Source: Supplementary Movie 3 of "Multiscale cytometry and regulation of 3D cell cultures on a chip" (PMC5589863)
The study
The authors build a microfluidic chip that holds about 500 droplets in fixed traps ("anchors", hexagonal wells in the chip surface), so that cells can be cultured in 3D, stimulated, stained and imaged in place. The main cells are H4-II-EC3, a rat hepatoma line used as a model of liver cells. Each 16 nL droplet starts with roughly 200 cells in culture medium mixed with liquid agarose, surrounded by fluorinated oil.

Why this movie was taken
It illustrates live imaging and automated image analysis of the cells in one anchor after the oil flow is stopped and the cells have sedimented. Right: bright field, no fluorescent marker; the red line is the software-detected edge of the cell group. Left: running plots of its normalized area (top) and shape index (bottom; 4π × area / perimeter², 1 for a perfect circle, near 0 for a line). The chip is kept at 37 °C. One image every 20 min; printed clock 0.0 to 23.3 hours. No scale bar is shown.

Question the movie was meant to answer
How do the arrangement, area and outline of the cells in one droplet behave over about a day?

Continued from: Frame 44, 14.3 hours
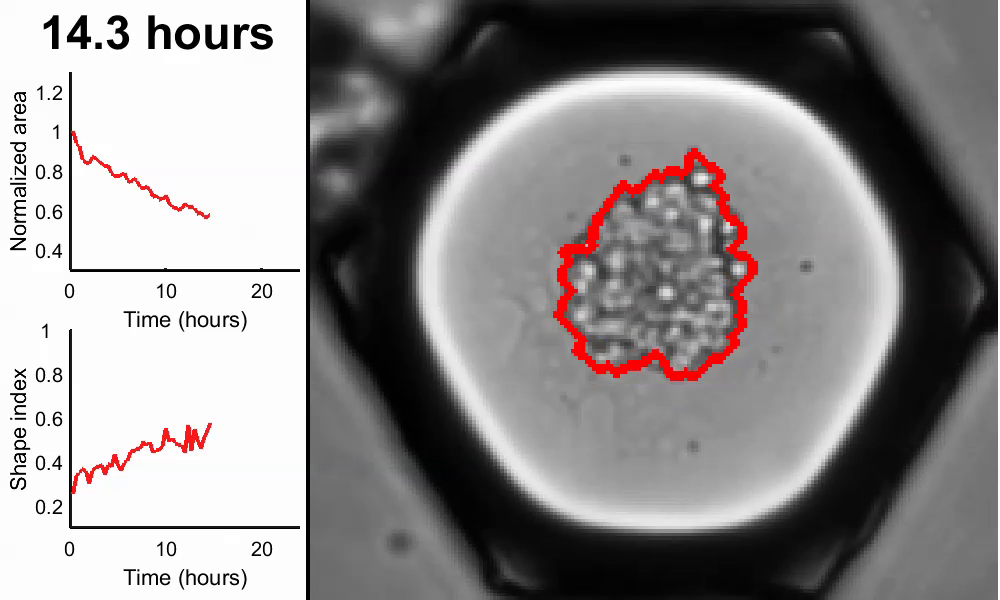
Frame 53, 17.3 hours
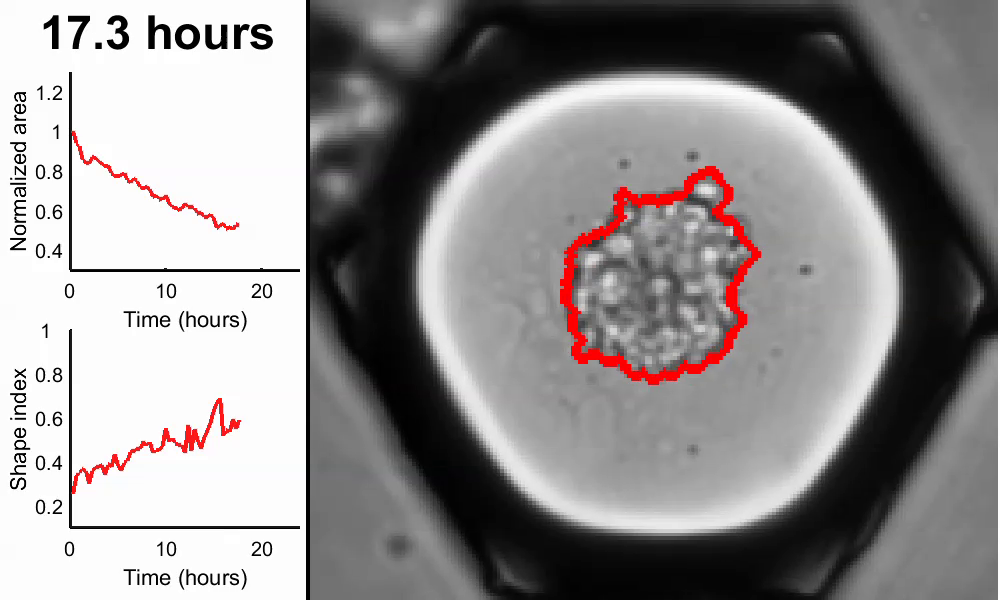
The aggregate becomes a compact, nearly round body by pulling in along its long axis. Its pointed upper end retreats, uncovering a fixed speck on the chip, and cells fill the notch on the lower border. Projected area drops from about 0.57 to 0.52-0.53, almost all between 14.7 and 15.0 hours, then holds at 0.51-0.53, so another round of compaction gives way to a pause. The body also turns clockwise by about 20° between 14.7 and 15.3 hours. Cell outlines inside are hard to resolve and the middle darkens relative to the rim, which fits cells stacking in depth as adhesion and cortical tension probably draw them together.

The border cells remain less integrated. The bright round cell that has sat at the aggregate's pointed end since about 9 hours is not absorbed as that end retreats, and by 17.3 hours it stands out as a knob on a narrow base. Such persistence makes a single division unlikely; weak adhesion, slow extrusion or death cannot be told apart here. The shape index peaks near 0.69, then falls to about 0.53 and recovers to 0.59. Much of that peak comes from border cells left outside the outline around 15.3 hours, so true rounding is more modest.

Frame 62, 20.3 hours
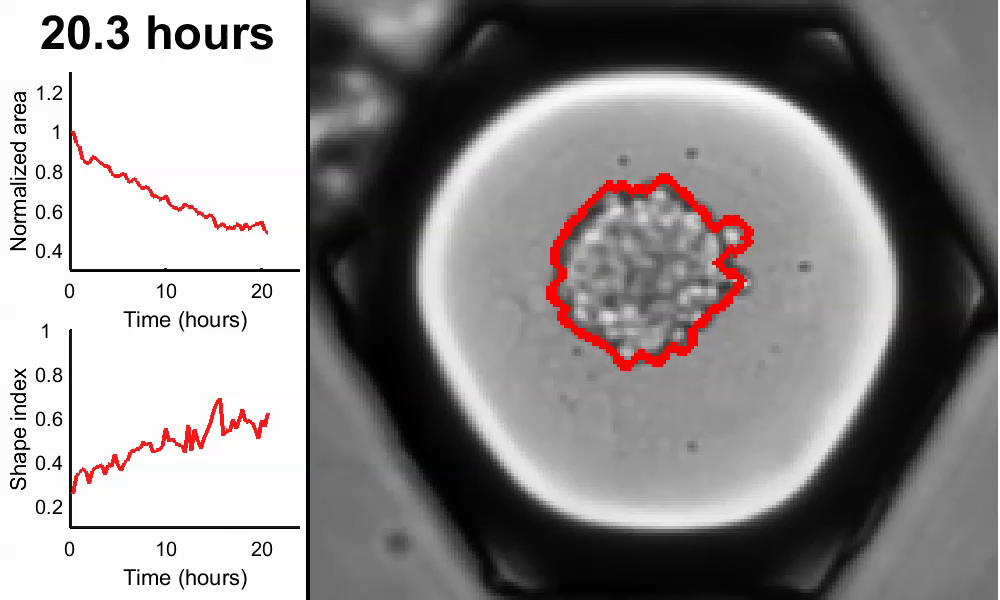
The aggregate has nearly reached its most compact form, and most remaining change is now at its border. Projected area stays near 0.51-0.54 until about 20 hours, then falls to about 0.49, partly because the outline cuts through a protruding cell. The core keeps its blurred, overlapping texture, so adhesion and cortical tension are probably close to balanced by the cells' resistance to further packing.

The whole body turns clockwise by roughly 40-45°, in several steps and with brief reversals, and carries the knob and a neighbouring cell with it. Both stay attached and end as bright round cells on narrow bases. The knob cell has now kept its rounded form at the border for many hours, far longer than a normal mitosis, so it is unlikely to be just a dividing cell; weak adhesion, extrusion or death remain possible. Smaller bulges on the lower right flank are absorbed. The shape index therefore wavers, dipping to about 0.51 near 19.3 hours and ending near 0.62: a fairly round core scored down by a few poorly integrated cells.

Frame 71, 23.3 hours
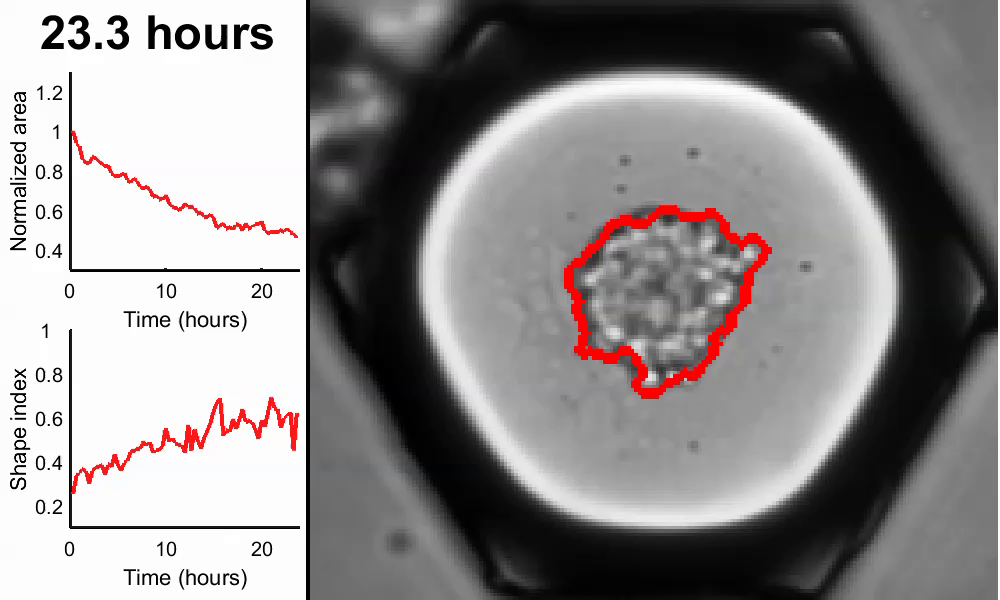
The aggregate stays near its packing limit, and cells at its border still move in and out. Projected area only creeps from about 0.49 to 0.47. The long-lived knob settles into a broad shoulder by about 22 hours, which makes extrusion or death less likely for it, while its neighbour remains a bright round cell on a narrow base. A fresh bulge emerges along the lower border and ends beside a deep notch. Local adhesion is therefore probably still uneven. The whole body turns back counterclockwise by about 25° after 21.3 hours, carrying that neighbour round with it, so the neighbour's shift is not migration along the border. The interior texture becomes coarser, which could reflect further merging of cell outlines; specks on the chip stay equally sharp, so a change in focus is less likely.

The shape index reaches about 0.69 as the outline bridges the gap between the two knobs, falls briefly to about 0.46, and ends near 0.62; these swings are largely border and edge-detection effects. Across the day, the cells roughly halve their footprint, mostly by 16 hours, and about double their roundness. They form a cohesive aggregate, though not a smooth spheroid, and cell stacking or loss could contribute to the smaller footprint.

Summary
Rat hepatoma cells, with little to grip but one another, turn a loose raft into a cohesive 3D aggregate. In related cultures, cadherin adhesion and the actin cytoskeleton drive such aggregation: blocking E-cadherin stops mammary cells from forming spheroids (PMC6361217). They probably act here, but neither is labelled. At 0 hours the cells are mostly round and distinct, within a ragged border. Early gap closure and settling cut projected area to about 0.84 within two hours; the cells then stall, changing neighbours while keeping three lobes (3.0 hours). From about 4 to 15 hours they compact in bouts, drawing in lobes and protruding border cells. Area falls to about 0.76 at 6.7 hours, 0.57-0.58 at 14.3 and about 0.52 by 15. Contacts yield early, when the lower lobe bends relative to the rest (3-5 hours); by 6-9 hours the parts turn almost as one. Interior cell outlines blur from about 11 hours and the middle darkens after 15, fitting flattening or stacking. Afterward area creeps to 0.47 while border cells move in and out of a fairly round core.

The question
The movie answers this clearly for area and partly for arrangement and outline. Normalized area falls from 1 to about 0.47, mostly before 16 hours. Shape index rises unevenly from about 0.27 to 0.62, so the group becomes rounder but not smooth. The frames at 0.0, 3.0, 6.7, 14.3 and 23.3 hours show the sequence: ragged raft, three-lobed group, angular body, blunt oval, then a rounded aggregate with knobs and a notch. Late index swings of 0.1-0.2 partly reflect edge detection. A single projected view cannot separate tighter packing from stacking or cell loss. One droplet cannot show how much the time course varies, but another movie of the study, taken after 24 hours, shows ten droplets that each hold one compact, roundish aggregate, several with bumpy borders, so this end point looks typical.

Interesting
First, the aggregate turns in both directions, including roughly 70-75° between 8.3 and 8.7 hours with its lobes in order, and a 20° swing at 12.3 hours that is undone within 20 minutes. This probably means passive drift of an unanchored body (moderate confidence). Tracer beads and a myosin inhibitor would help separate flow from cell-generated turning.

Second, compaction and smoothing come apart: the footprint nearly levels off by 16 hours, yet the border keeps changing. Packing may become limited by cell stiffness while edge adhesion stays uneven. I am confident of the timing, but not the cause. Confocal height measurements, E-cadherin and myosin imaging, and adhesion blocking would test it.

Third, some border cells stay bright and round for hours. One can be followed from the arm's tip at about 9 hours, through a knob on a narrow base at 17.3 hours, to a broad shoulder by about 22 hours, so such cells can probably be reintegrated rather than shed, and a single division cannot explain it. Its identity is fairly, not fully, certain. Sparse nuclear labelling with a viability dye would distinguish weak adhesion from death.

